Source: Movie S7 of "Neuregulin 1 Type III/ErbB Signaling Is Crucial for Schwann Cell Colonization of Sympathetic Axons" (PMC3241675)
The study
The authors culture superior cervical ganglia from mouse embryos on collagen gel with nerve growth factor (NGF), so that axons grow out of the explant, and study the migration, division and death of the ganglion's own Schwann cells along these axons, using drugs and a mouse mutant.

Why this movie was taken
It is the drug-treated partner of a control movie (S5) and of a movie with a blocker of cell division (S9). The explant is from an E17 embryo; an inhibitor of EGFR/ErbB2/ErbB4 was added on day 3 in vitro, and imaging ran from day 3 to day 4. Single panel, greyscale transmitted light, apparently with no fluorescent marker. The thin fibres are axons. Frames are stated to be 10 min apart; 89 frames would be about 15 h, but no clock is printed. Scale bar 100 µm. A small white arrow in the first frame is not explained in the caption. The position of the explant is not labelled.

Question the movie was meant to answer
How do the cells along the axons behave over time when the ErbB inhibitor is present?

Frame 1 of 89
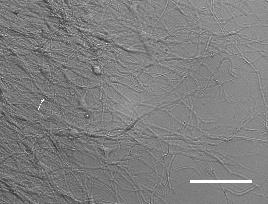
Sympathetic neurons in the ganglion have extended axons across the collagen, supported by NGF, and these axons are the track and probably a main signal source for the ganglion's Schwann cells. The mat is dense on one side and thins into separate bundles and single fibres on the other, so the explant probably lies beyond the dense side and the axons grow away from it.

In other peripheral nerves, axonal neuregulin-1 binds ErbB3 on Schwann cells. ErbB3 has little kinase activity of its own and signals through its partner ErbB2, promoting Schwann cell migration, division and survival. An inhibitor acting on ErbB2 should therefore cut this axon-to-glia signal while leaving NGF signalling through TrkA in the neurons largely intact. The movie asks whether the cells still move, divide or survive without it.

At the start the axon network is continuous, with many fibres gathered into fascicles. Elongated thickenings along some bundles are probably Schwann cells, though without a marker they could be places where axons converge. One rounded cell body and a smaller, compact refractile body lie within the mat; rounding could mean division, detachment or early death, and one frame cannot decide. The arrow probably marks a cell to follow, but no distinct cell can be resolved at its tip.

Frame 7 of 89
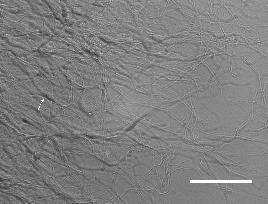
Cells in the axon mat are still dividing during this first hour. The rounded cell from the opening splits into two small bodies by frame 3, and by frame 7 these no longer stand out, so the daughters have probably flattened back among the axons. That settles its rounding as mitosis. A second cell rounds up nearer the top edge by frame 4 and is a pair by frame 6. A third, above the arrow, rounds up by frame 4 and is lost from view by frame 6, with no daughters resolved.

These are probably Schwann cells, though fibroblasts are possible. Cells already past their growth-factor-dependent step into the cycle would finish mitosis even with ErbB signalling blocked, so early divisions do not show that division is independent of ErbB.

The central spindle thickening reaches roughly 20 µm further out along its bundle, suggesting a cell elongating or gliding on axons. A spindle body is now resolvable at the arrow tip, almost stationary. The compact refractile body stays put and is probably dead.

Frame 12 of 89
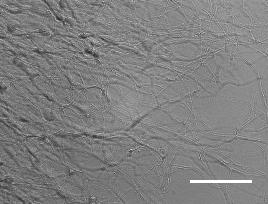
Cells in the mat keep entering and completing mitosis with the inhibitor present. One on the upper bundles thickens in frames 8 and 9, rounds up and is a clear pair by frame 11. Another, on the fascicle leading to the central spindle, rounds by frame 9, is paired in frames 10 and 11, and has largely flattened along the axons by frame 12. The quick re-spreading implies that the daughters keep their adhesion to axons. Other rounded bodies appear toward the dense side without a resolved split, so their fate is open.

This is still within the first two hours of imaging. These cells may have committed to division before the drug acted, or another mitogen may drive them, so a later decline would be informative.

The arrowed spindle barely moves, but the body of the central spindle advances roughly 8 µm outward while its outer end tapers onto the axon bundle, so it is probably gliding slowly as well as elongating. Outward movement is therefore not abolished at this stage. Farther out, axons shift and regroup, so their growth and bundling continue.

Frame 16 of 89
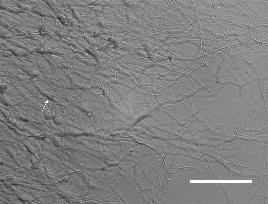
A newborn cell now migrates outward along axons with the inhibitor present. The outer daughter of the lower-fascicle division leaves its sister and lies about 30 µm farther out by frame 16; it is faint against the bundle in frames 14 and 15, but the track is otherwise continuous. The central spindle also advances about another 10 µm, shorter and thicker. So glial motility and outward direction both survive the first two and a half hours, either because the block is incomplete or because gliding itself needs little ErbB input.

Fates differ from cell to cell. The cell just below the arrow rounds up at frame 13 and is two-lobed at frame 14, leaving two faint outlines, so it probably divided. Another, farther out on the upper bundles, darkens by frame 14, looks double in frame 15 and is less compact by frame 16; division is likely there too. On the upper bundles nearer the dense side, however, a cell condenses by frame 15 into a dark, lobed, granular body and is a smaller cluster by frame 16. That resembles apoptotic blebbing, which loss of ErbB survival signalling could cause, though a single case could also be background death.

The arrowed cell stays spindle-shaped and nearly stationary.

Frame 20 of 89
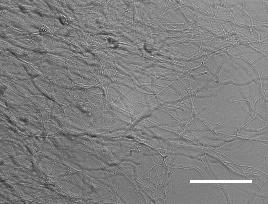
The daughter on the lower fascicle keeps migrating, covering about another 26 µm outward by frame 20, so it has travelled roughly 60 µm in 100 minutes since its mother divided. It reaches the fork where the fascicle branches near the central spindle, which itself creeps about 5 µm outward and slims again, so its thickening did not lead to rounding. Axons can therefore still carry glia outward under the inhibitor.

Meanwhile more cells on the upper bundles lose their spindle shape. The rough, granular cluster near the dense side, the suspected apoptotic body, stays in place without re-spreading, unlike the earlier daughter pairs. Another cell closer to the top edge rounds up from frame 18 and is granular by frame 20. Farther out, one cell stays dark and lobed, and a neighbour rounds up only in frame 20. Blocked ErbB survival signalling could explain this, but mitosis remains possible for the newer ones.

A cell beside the compact refractile body shortens by frame 18 and re-elongates by frame 20 with no division resolved, so rounding is not always followed by death or mitosis. The arrowed cell keeps its body in place while its outer process extends, retracts and extends again by roughly 20 µm, probably exploring the axon without translocating.

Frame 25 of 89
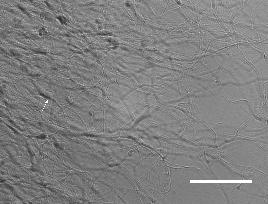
Glia now move in both directions, and the cells still react individually. The cell beside the compact refractile body separates from it and shifts about 25 µm toward the dense side in 50 minutes, while the refractile body stays put. The arrowed spindle also begins to slip inward, by about 6 µm without rounding. The daughter that glided outward has stopped at the fork of the lower fascicle. Motility therefore persists with the inhibitor; the mix of inward, outward and stationary cells could mean that outward bias is weakening, or could be ordinary back-and-forth movement.

On the upper bundles, the cell that rounded at frame 20 is two-lobed by frame 22, two slim strands at frame 23, and thin along the fibres by frame 25, so it probably divided and re-spread. Its three neighbours nearer the dense side stay lumpy without re-spreading, which favours death for them.

A cell on the lower fascicle condenses by frame 23 and remains compact; mitosis and death are both possible. The central spindle, its outward advance over, stays elongated in place.

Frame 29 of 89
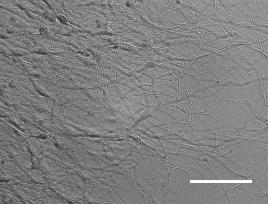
Division continues more than four hours into imaging with the ErbB inhibitor present. Near the dense side, a cell rounds up by frame 27, is a close pair at frame 28, and has separated and begun to flatten by frame 29. Cells already committed when imaging began explain this less easily than the earliest divisions. Incomplete inhibition or another mitogen, perhaps in the medium or from axons, could sustain cycling.

On the upper bundles, the lobed cell farthest from the dense side stretches into elongated bodies lying along the fibres. Its recovery weakens my earlier suggestion that all three lumpy neighbours were dying; division or simple re-spreading fits it better. The granular cluster never re-spreads, so it remains the best candidate for death. The cell on the lower fascicle stays compact without splitting, so it no longer looks like ordinary mitosis.

The arrowed spindle slips inward by another 5 to 6 µm, about 12 µm in the last 90 minutes. It stays elongated with a persistent inner process, so this is a slow glide along axons rather than rounding or detachment.

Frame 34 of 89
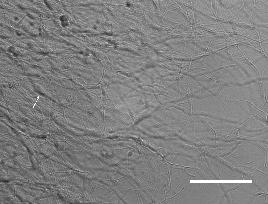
A second glial cell migrates outward more than five hours into imaging. The spindle that remained on the lower fascicle near the site of the early division leaves it after frame 29 and glides about 35 µm outward by frame 34, staying elongated on the bundle. The arrowed spindle meanwhile slips only a few micrometres inward. So the inhibitor has not stopped migration, and neighbouring cells on different bundles can head opposite ways.

Division also persists. On the upper bundles near the dense side, an elongated cell rounds up over frames 30 to 33 and is a two-lobed body, probably a new pair, at frame 34. A second cell nearer the edge of the dense side thickens from a spindle at frame 32 and is two-lobed at frame 34, probably also dividing. A control is needed to judge the rate.

The granular cluster, my best candidate for death, loses its compact outline from frame 31 and is barely resolvable by frame 34. That fits a corpse breaking up or being engulfed by neighbours, but drifting out of focus would look similar. Farther out, separate axons align into a longer continuous bundle that can be followed about 50 µm farther beyond the central spindle, so neurons keep growing or bundling.

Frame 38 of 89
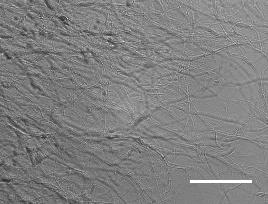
The arrowed cell's slow inward slide speeds up as it changes shape. It shortens and thickens between frames 34 and 36, its long outer process becomes hard to trace, and by frame 38 its body lies a further 13 µm or so closer to the dense side, roughly 27 µm in from its starting place. Shortening the outer process while the body shifts inward probably reflects weaker anchorage on the outer side and actomyosin contraction toward the inner one, though drawing in its ends could also be the start of rounding.

The cell that had glided outward on the lower fascicle also turns round: it stops at about frame 36 and has begun to move back by frame 38. Two reversals toward the dense side fit weaker outward bias under the inhibitor, but Schwann cells may pause and turn normally.

Near the edge of the dense side, the two-lobed cell has become elongated bodies by frames 37 and 38, as daughters re-attaching to axons would. The suspected new pair on the upper bundles also becomes slimmer and more elongated, which fits re-attachment too. The central spindle thickens again without moving outward.

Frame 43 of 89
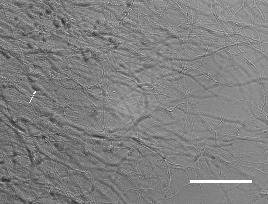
The arrowed cell divides, about seven hours into imaging with the inhibitor present. It is still a spindle at frame 39, draws in its ends at frame 40, is round at frame 41 and two-lobed at frame 42. By frame 43 two bodies lie roughly 15 to 20 µm apart along the same axon line, with the arrow on the outer one. Pre-mitotic retraction probably contributed to the last part of its inward shift, but the cell had been sliding inward as a spindle for about three hours before, so it did migrate, about 30 µm in all.

The cell on the lower fascicle completes its reversal, gliding about 20 µm back inward by frame 43 to near where its run began. Its motility is intact but its outward gain is lost.

Near the top edge, where a suspected pair formed at frame 34, a body rounds up by frame 41 and is in two pieces by frames 42 and 43, beside a third. A second full cell cycle within about 80 minutes is implausible, so fragmentation, or division of a different neighbour, is more likely.

The arrowed division is harder to explain as a cell committed before drug addition. Residual ErbB activity or another mitogen probably sustains cycling. The central spindle stays in place.

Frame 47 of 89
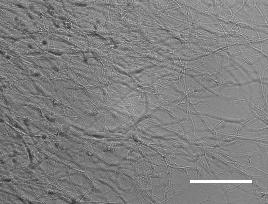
The arrowed cell's division now ends in a viable-looking daughter. The outer daughter, which the arrow follows, lengthens over frames 44 to 46 and by frame 47 is a slim spindle aligned with the axons, about 50 minutes after its mother was two-lobed. Its body has crept about 7 µm outward, so it has regained adhesion, shape and slow movement. The inner daughter thins and moves inward along the same axon line by frame 45 and is then lost among the fibres. With the inhibitor present, axon contact or another adhesion signal is probably enough to drive re-spreading.

A compact body close to the division line is not obviously the sister: a short spindle already lay there before the mother divided, and it is now drawing in and thickening.

Nearer the top edge, another cell rounds up at frame 45 and stays dark and undivided through frame 47; it looks smaller than the mitotic cells seen earlier, which favours early death, though mitosis is not excluded. On the bundle just below it, a spindle thickens in frames 46 and 47 but keeps its tapered ends. The cluster of bodies on the upper bundles becomes smaller and granular at frame 47, in keeping with fragmentation. The central spindle again holds its place.

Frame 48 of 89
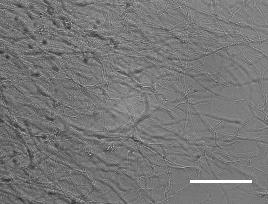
The cells and axons change little over these 10 minutes, so the mat keeps its organisation with the inhibitor present and no new division or death can be confirmed. The cell that rounded at frame 45 is still dark, compact and undivided. Earlier cells here usually became pairs within about 20 to 30 minutes of rounding, so this one is at the slow end, but a prolonged mitosis and early death both remain possible.

The spindle on the bundle just below it looks slimmer again and keeps its tapered ends. Its thickening was therefore probably a brief contraction, with adhesion to the axons maintained, rather than entry into mitosis.

The central spindle again stays in place. Farther out, the main axon bundles keep their courses, while fine fibres shift too little to establish growth or retraction over a single interval.

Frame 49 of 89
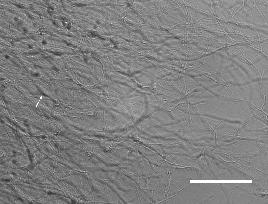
The arrowed daughter keeps its elongated spindle form about 70 minutes after its mother was two-lobed. Its body moves only about 2 µm in these 10 minutes, but it now lies some 14 µm farther out than at frame 43. Re-spreading has therefore lasted beyond the initial recovery and is accompanied by slow outward creep, so the cell retains a working grip on axons while ErbB signalling is inhibited.

Nearer the top edge, the slow rounded cell stays a single, compact, evenly round body about 40 minutes after it appeared. It has neither split, as the earlier mitotic cells did within 20 to 30 minutes, nor re-spread. Its persistence at a size clearly below theirs makes condensation in death more likely than a slow mitosis. The spindle just below it stays tapered and attached along its bundle, supporting a transient contraction earlier.

The central spindle again stays in place. Among the outermost axons, one fine curved fibre can be traced farther than before, which could reflect growth or bundling, but image sharpness also changes between these frames, so extension is not established. The main bundles hold their courses.

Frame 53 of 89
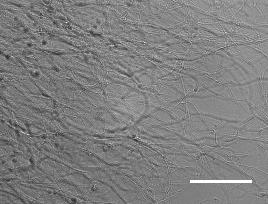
The arrowed daughter stays anchored to its axons nearly two hours after its mother divided and creeps slowly outward, about 5 µm in these 40 minutes and roughly 18 µm since frame 43. It holds a spindle shape with processes along the fibres, and its outer process can be traced farther in frames 50 and 51; by frame 53 the body is darker and slightly thicker. Its pace is below that of the earlier run on the lower fascicle, which could reflect weak ErbB drive, though a slow phase after mitosis would look similar.

Two cells draw in meanwhile. On the dense side, a long, curved cell shortens into a thick oval by frame 51 and is smaller by frame 53. Where the lower fascicle forks, a small dark body rounds up from frame 51 at the inner end of the spindle that had glided there earlier. Loss of adhesion with actomyosin contraction would explain both; premitotic rounding and early death are possible, and no daughters are resolved. Just inward from the arrowed cell, the former short spindle is now a rounded body, in place and undivided.

The central spindle stays elongated. Farther out, thin axons realign into a more continuous mesh, so the neurons keep remodelling their network.

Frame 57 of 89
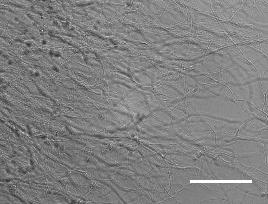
The central spindle, anchored in one place for hours, abruptly loses its shape. It is still elongated at frame 54, and by frame 55 it has collapsed into a compact, dark body on its bundle, which is lobed by frame 57. A collapse within ten minutes implies sudden loss of adhesion with actomyosin contraction; it could precede mitosis, but no daughters separate, so early death is possible. At the fork just below, the small dark body beside the fascicle spindle is darkest at frame 54 and shrinks by frame 57, which looks more like condensation than division.

Other cells still divide more than nine hours into imaging. On the upper bundles near the dense side, the spindle that thickened earlier shortens by frame 55, is compact at frame 56 and is a close pair by frame 57. On the dense side, beside the shortened curved cell, another rounds by frame 55, is a pair at frame 56 and is flattening at frame 57. The inhibitor has therefore not stopped mitosis, although slowing can be judged only against the control.

The arrowed daughter slims and shifts about 4 µm inward, so its outward creep has ended and its darkening did not begin another rounding. Outer axons lose some cross-links and realign, showing continued remodelling.

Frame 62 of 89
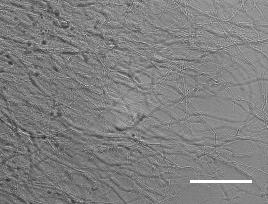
The arrowed daughter now migrates with the inhibitor present, and it does so inward. Its body stays elongated while gliding about 20 µm toward the dense side, mostly between frames 57 and 61, undoing the outward creep since its birth. This is whole-cell displacement without rounding. Locomotion therefore does not stop under the drug; loss of an outward cue would fit, but ordinary back-and-forth movement could do the same.

The pair formed on the upper bundles lengthens from frame 58 and, by frames 61 and 62, probably lies as two spindles roughly 40 µm apart, so daughters can re-attach and spread apart along axons. Outward of the arrowed cell, a round body appears at frame 60 and is double at frames 61 and 62. It is smaller than the mitotic cells seen earlier and arises where granular material lay, so a dying cell breaking up is as likely as a division.

The collapsed central spindle stays a lobed, dark body and has not re-spread, which weakens transient contraction. On the same bundle just inward, a strand-like cell thickens into a club by frames 61 and 62. The small body at the fork is now a round dot. Several rounded neighbours elsewhere also stay compact, so glia along the bundles that held out longest are now losing their shape.

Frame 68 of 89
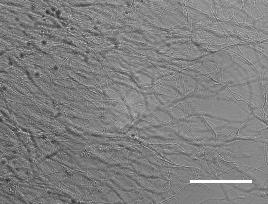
The arrowed daughter keeps migrating inward, so its earlier shift was the start of a sustained run. It stays elongated and aligned with the axons, hardly moves until frame 64, then glides about 12 µm toward the dense side by frame 68, drawing level with a rounded neighbour; the whole run since frame 57 is roughly 35 µm. Loss of ErbB-dependent outward guidance could explain the direction, but one cell cannot exclude a normal excursion. Its motility machinery and grip on axons clearly still work.

The rounded neighbours beside its path stay compact and undivided for the whole hour. Healthy mitosis now looks unlikely for them, so death or a stalled division is more probable. The two bodies that appeared outward of the arrowed cell do not lengthen into spindles: one fades and the other stays small and compact, which favours fragmentation over a successful division. Near the top edge more cells become dark and compact, some clustered, with their fate unresolved.

What was the central spindle shrinks after frame 62 to small spots by frame 66, and the club-shaped cell just inward on its bundle breaks into fragments over frames 63 to 66. Neither leaves traceable daughters, so death is the likeliest reading. Outer axons keep regrouping around them, so loss of glial shape is not matched by loss of axons.

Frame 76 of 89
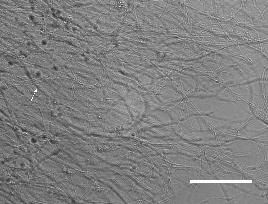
The arrowed daughter has paused its inward run. Its body stays beside the rounded neighbour it had just passed, moving inward by only a few micrometres, while a long process stays aligned with axons on the outward side, where the reappearing arrow now points. A migrating cell that stops while keeping its grip on the axons fits intermittent locomotion, so the earlier run does not establish a steady inward drive.

The nearby rounded cells remain compact and undivided for another 80 minutes, far longer than the successful mitoses here, which strengthens the case for death, though stalled mitosis remains possible. More cells lose their spindle shape: one near the top edge is dark and round from frame 71, and another on the lower fascicle is conspicuously round by frames 75 and 76. A rough, refractile cluster at the top edge persists from frame 73, resembling a fragmenting cell. Loss of ErbB survival signalling could explain this accumulation, but the control must exclude normal turnover.

No new daughter pair is clear. Outer axons keep realigning, so the neurons remain active.

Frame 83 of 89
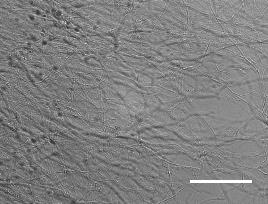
The arrowed daughter reverses slightly instead of resuming its inward run. Its spindle body thickens and lengthens along the axons, and its centre shifts outward by roughly 8 µm. A more definite outward movement appears on the lower fascicle, where a spindle that had stayed in place for hours lies about 15 µm farther out by frame 83. Outward gliding therefore persists more than 13 hours into imaging, which weakens any reading of the inhibitor as abolishing outward movement; short runs, pauses and reversals describe these cells better.

The rounded cell beside the arrowed daughter's path looks uneven from about frame 79 and blurred by frame 83, but a slim second spindle now lies alongside it and accounts for much of that outline, so the compact body has probably not broken up or re-spread. The conspicuous round cell on the lower fascicle shrinks after frame 79 with no resolved split, favouring condensation in death over mitosis. Near the top edge other compact cells persist, so the accumulation of rounded cells continues. No new division is clear.

Farther out, axons form a small loop on the upper bundles and align into straighter outer bundles, so the neurons remain active while many glia-like cells lose shape.

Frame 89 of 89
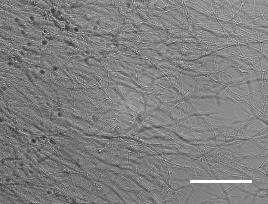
The arrowed daughter ends the movie still gripping its axons, keeping its spindle shape beside the same neighbours with only a few micrometres of inward drift over this last hour. Born at frame 43, it crept outward, ran inward and then paused, finishing about 20 µm inward of where it began. Its motility survives the inhibitor, but it shows no sustained outward migration. The spindle on the lower fascicle advances slightly by frame 84 and then stops, still elongated.

The round neighbour beside the arrowed cell is dark and compact again from frame 87, now clear of the spindle alongside it. With no daughters or stable re-spreading over several hours, death or a stalled cell fits.

Farther inward, a cluster separates into several dark lobes by frame 86 and is rough and granular by frame 89, resembling apoptotic fragmentation. Many other rounded cells persist, and no division is clear. Loss of ErbB survival and mitogenic signals probably contributes, though only the control can establish abnormal rates.

Where the central spindle once lay, only a small, rough, dark body remains. Outer bundles loosen and reconnect around it, so axon remodelling continues without wholesale network collapse, consistent with NGF support.

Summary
NGF-supported sympathetic neurons maintain a network of axons, and spindle cells, probably Schwann cells, grip it. In other systems, neuregulin-1 acting through ErbB2/ErbB3 stimulates Schwann cell motility (PMC3445819); here that signal should be blocked. During the first two hours (frames 1-12), several cells round up, split and flatten back onto axons. One daughter then glides about 60 µm outward along the lower fascicle (frames 10-20), and the central spindle creeps roughly 25-30 µm outward by frame 19. The arrowed cell slides about 30 µm inward from frame 22 and divides at about 7 h (frames 41-43). Its outer daughter creeps about 18 µm outward, runs roughly 35-40 µm inward at about 9-11.5 h (frames 57-69), then pauses. The central spindle collapses abruptly between frames 54 and 55 and shrinks to small remnants by frame 66. The last clear pairs form at about 9 h (frames 56-57). Meanwhile compact, undivided cells accumulate in the inner mat until the end at about 14.7 h, and some become granular. Axons keep regrouping without wholesale collapse.

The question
With the inhibitor present, cells still move, in both directions and at up to about 35 µm/h, but their runs are short: a second cell on the lower fascicle goes about 37 µm out (frames 28-36) and returns, and the arrowed lineage ends roughly 45 µm inward of its start. In the control S5, the arrowed lineage advances about 340 µm outward over the same number of frames while dividing, so sustained outward progress, rather than motility, is what is missing here. Cells divide for at least nine hours (frames 3, 11, 28, 42, 56, 57). The clearest difference is in shape and probably survival. Compact bodies that stay in one place for two hours number 13 here, against one in S5 and one in S9; looser detection gives 23, 4 and 6. Blocked division alone therefore does not explain them. Death is their likeliest fate, but no death marker was used. Identity is unmarked, each condition is a single field, the control field holds fewer cells at the start, and crowding limits tracking.

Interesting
1. Division seems to fade late: I found no clear new pair after frame 57; the double body at frames 60-62 was small and never re-spread. Control cells still form clear pairs at frames 64 and 70. Committed cells may run out as mitogenic signalling falls, or dying cells may hide divisions. Confidence is low to moderate. EdU pulses at successive times, with phospho-ErbB2 checks, would test this.

2. Rounded cells persist for hours without daughters or evident clearance: one on the lower fascicle from about frame 23, one near the top edge from frame 45. They cover less than half the area of the mitotic cells, which suggests condensed corpses, but living detached cells are not excluded. Live caspase and membrane-integrity dyes, a chromatin reporter and drug washout would distinguish these.

3. The central spindle holds its bundle for hours, then collapses within ten minutes, and the axons there loosen and reconnect afterwards. Glial adhesion may help hold fascicles together, but axons regrouped throughout, so the link is a guess. Ablating single labelled glia, or treating glia-free axons with the inhibitor, would separate glial loss from direct effects on axons.

